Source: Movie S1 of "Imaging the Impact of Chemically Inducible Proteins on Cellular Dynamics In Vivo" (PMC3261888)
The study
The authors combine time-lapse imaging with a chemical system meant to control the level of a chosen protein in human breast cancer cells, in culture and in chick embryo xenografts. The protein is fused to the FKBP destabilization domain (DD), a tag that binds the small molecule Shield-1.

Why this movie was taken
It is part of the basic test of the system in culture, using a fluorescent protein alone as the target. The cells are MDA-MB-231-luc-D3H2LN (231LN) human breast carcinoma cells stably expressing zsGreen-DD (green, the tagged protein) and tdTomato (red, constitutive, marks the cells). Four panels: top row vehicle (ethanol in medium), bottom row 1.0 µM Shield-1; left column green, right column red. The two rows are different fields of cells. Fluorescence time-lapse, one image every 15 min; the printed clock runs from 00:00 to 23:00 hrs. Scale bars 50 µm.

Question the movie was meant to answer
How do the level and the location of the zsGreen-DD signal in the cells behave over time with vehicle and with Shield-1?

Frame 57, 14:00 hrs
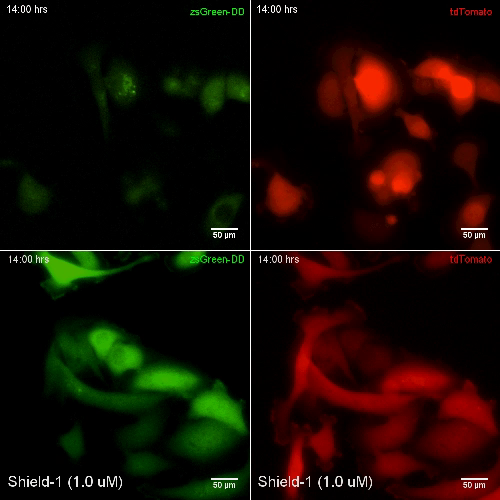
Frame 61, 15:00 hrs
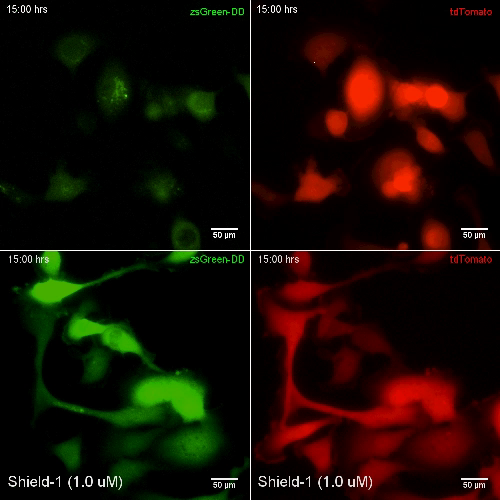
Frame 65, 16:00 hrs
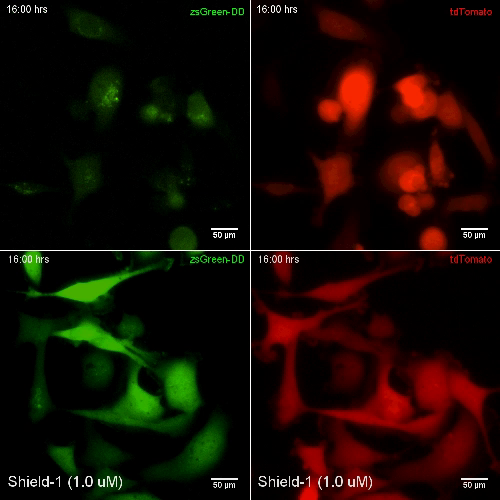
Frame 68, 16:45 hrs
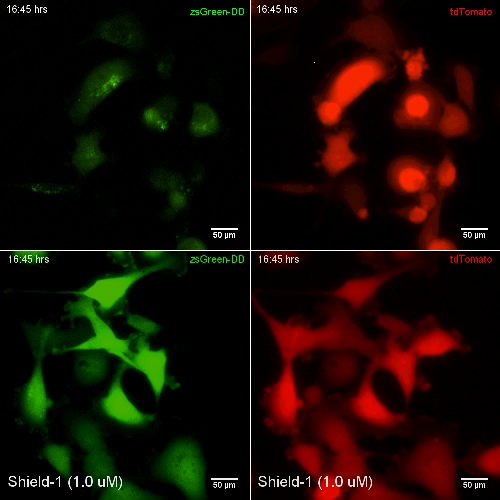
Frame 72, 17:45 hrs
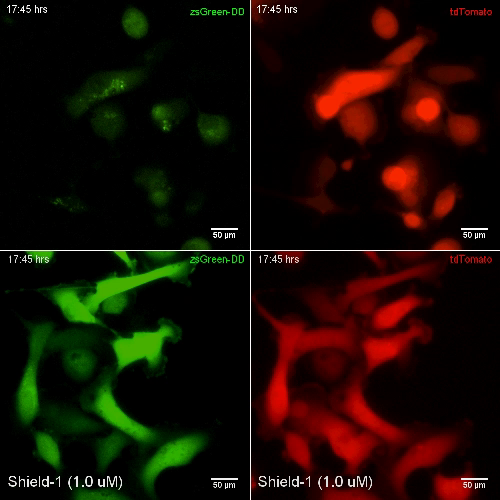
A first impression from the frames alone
A tiny tdTomato-rich body persists for hours, changes shape and seems to pass from one host cell to another. Seen: from about 13:45 a round tdTomato-rich body much smaller than any neighbouring cell lies on a dim, flat cell under the lower group. A similar body moves upward with a dim cell at 16:15-17:30, is elongated at 18:15, sits against the star-shaped cell from about 18:45 to 21:30, and by 22:15-23:00 is clear of that cell and lies at the tip of a dim spindle cell. It keeps strong tdTomato and shows no obvious zsGreen-DD. Identity is continuous from about 16:45 onward; the link between 15:00 and 16:00 is less secure. Inference: it could be a cytoplasmic fragment (cytoplast) or apoptotic body pinched from the group, which was dividing and blebbing at 12:00-13:00. A sealed fragment would keep stable tdTomato while unstable zsGreen-DD decays. The shape changes could mean limited motility of its own or passive pulling by neighbours. The notes do not describe it.

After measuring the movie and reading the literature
Tiny red body handed between cells for hours
In one field, one red-labelled body much smaller than a cell appears among rounded, blebbing breast cancer cells and seems to persist for about ten hours, touching three cells in turn and stretching most when it has just come free; it is most simply a shed fragment or the remains of a dying cell carried along, but what it is was not tested.

What the body is, and what moves it, could not be tested: the movie has no nuclear, membrane or death marker, and the one mechanical test available, a search for a tether, came out negative. What follows rests on one body in one field.

In the vehicle field a group of rounded tumour cells is blebbing at about 12:30. A small round tdTomato body appears at the side of the brightest cell in frame 51 and is clearly apart by frame 54. It remains far smaller than a rounded cell and holds about the same total tdTomato to 23:00. Being isolated and sharp in ten frames, it is not the tip of a larger cell. Its identity across 15:00-15:15, when it jumps 43 pixels along the cropped bottom edge, is likely but not proven.

It touches three cells in turn: a dim cell to frame 71, the star-shaped cell from 77 to 87, and a dim spindle in the last frame. It moves with the dim cell, and only partly with the star cell, along whose rim it slides. After 2 of 2 visible detachments it stretches, to length/width 2.56 at frame 74 and 1.61 at 89, then rounds up. On hosts the median is 1.15, though it reaches 1.42 and 1.48 in two frames there. Passive pulling would fit the timing, but no bridge is seen at high gain, and the first stretch lasts about an hour. Weak motility of its own therefore stays open.

The zsGreen part of the first interpretation fails. Green is faint but above empty background in 22 of 23 resolved frames and does not decline; the green/red ratio rises slightly. Bleed-through could contribute. No uptake by a host was seen.

A shed fragment or a dying-cell remnant, carried passively, remains the best reading at about 70%; a very small living cell is the main alternative. One comparable fragment emerges at a cell edge in Movie S2 and is met again by a large cell, but serial contact repeats in 0 of 2 movies opened.

The paper does not mention the body, although Figure 2A at 18 h shows it unmarked; Figures 5 and 6 add nothing on it. The nearest opened work shows fragments left by the parent cell line, with large bleb-derived vesicles and debris uptake also published. What is left as new is a single, long-followed example of contact with successive cells. Size is uncertain two-fold, because the movie and figure label the same bar 50 and 25 micrometres.

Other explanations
1. Small living cell or microcell, about 13%: keeps tdTomato, faint green and changing shape; against: about one-sixth the projected area of a rounded neighbour, never spreads or divides. Needs a nuclear marker.
2. Anucleate fragment with motility of its own, about 12% (raised from 8%): stretch to 2.56 and 8.5 px net shift in 72-76 with no visible bridge; against: short, no lamellipodium or sustained path.
3. Two bodies joined at 15:00-15:15, about 20%, independent of identity: 43-px jump at the crop; against: matched size and host position. If true, the later body lasts 7.75 h and the two detachments are unchanged.
4. Tip of a larger cell, about 3%: isolated on dark background in 10 free frames.
5. Display artefact, drift, saturation or repeated frames, under 2%: no clipped pixels, small shifts, no zero frame differences.

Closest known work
Nearest: PMC7733495 (opened passages): MDA-MB-231 cells leave membrane-bound fragments in their wake on collagen I. Same: parent line, shed fragments. Differs: small dye-labelled vesicles, left behind. 
PMC4484459 (opened passages): 1-10 um large oncosomes shed from prostate cancer blebs, filmed at release. Same: large bodies from blebs. Differs: line, mode 2-3 um, no serial riding in the passages read.
PMC4221723 (opened passages): MDA-MB-231 cells surround MDCK cells and take in debris. Same: line handling debris. Differs: 3D, uptake.
PMC3344932 and PMC4552846 (openings only): uptake of apoptotic bodies by neighbours; blebbing anucleate fragments.
Left as new: one example of a long-lived body in contact with three tumour cells in turn. Not finding it in nine searches is weak evidence of absence.

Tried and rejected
Nearest-peak tracker left the body after frame 61; positions were seeded by eye and refined. Half-maximum shapes merged body and star cell in 78-87; a band-pass outline was used instead. Decay of zsGreen: tested, not found. Tether: tested by sectors and at 7x gain, not supported; sectors in 72, 88, 92 are dominated by nearby cells. Automatic host mask failed in 72-76, so no co-movement statistic is given for the free interval. Isolated-blob counts find this body in 20 frames but miss it beside cells and count cell tips in S2 Shield-1, so no rate or treatment comparison is made. Summed red falls from 541k to 428k at 53-54, but saturation and cells leaving the window prevent naming a parent.

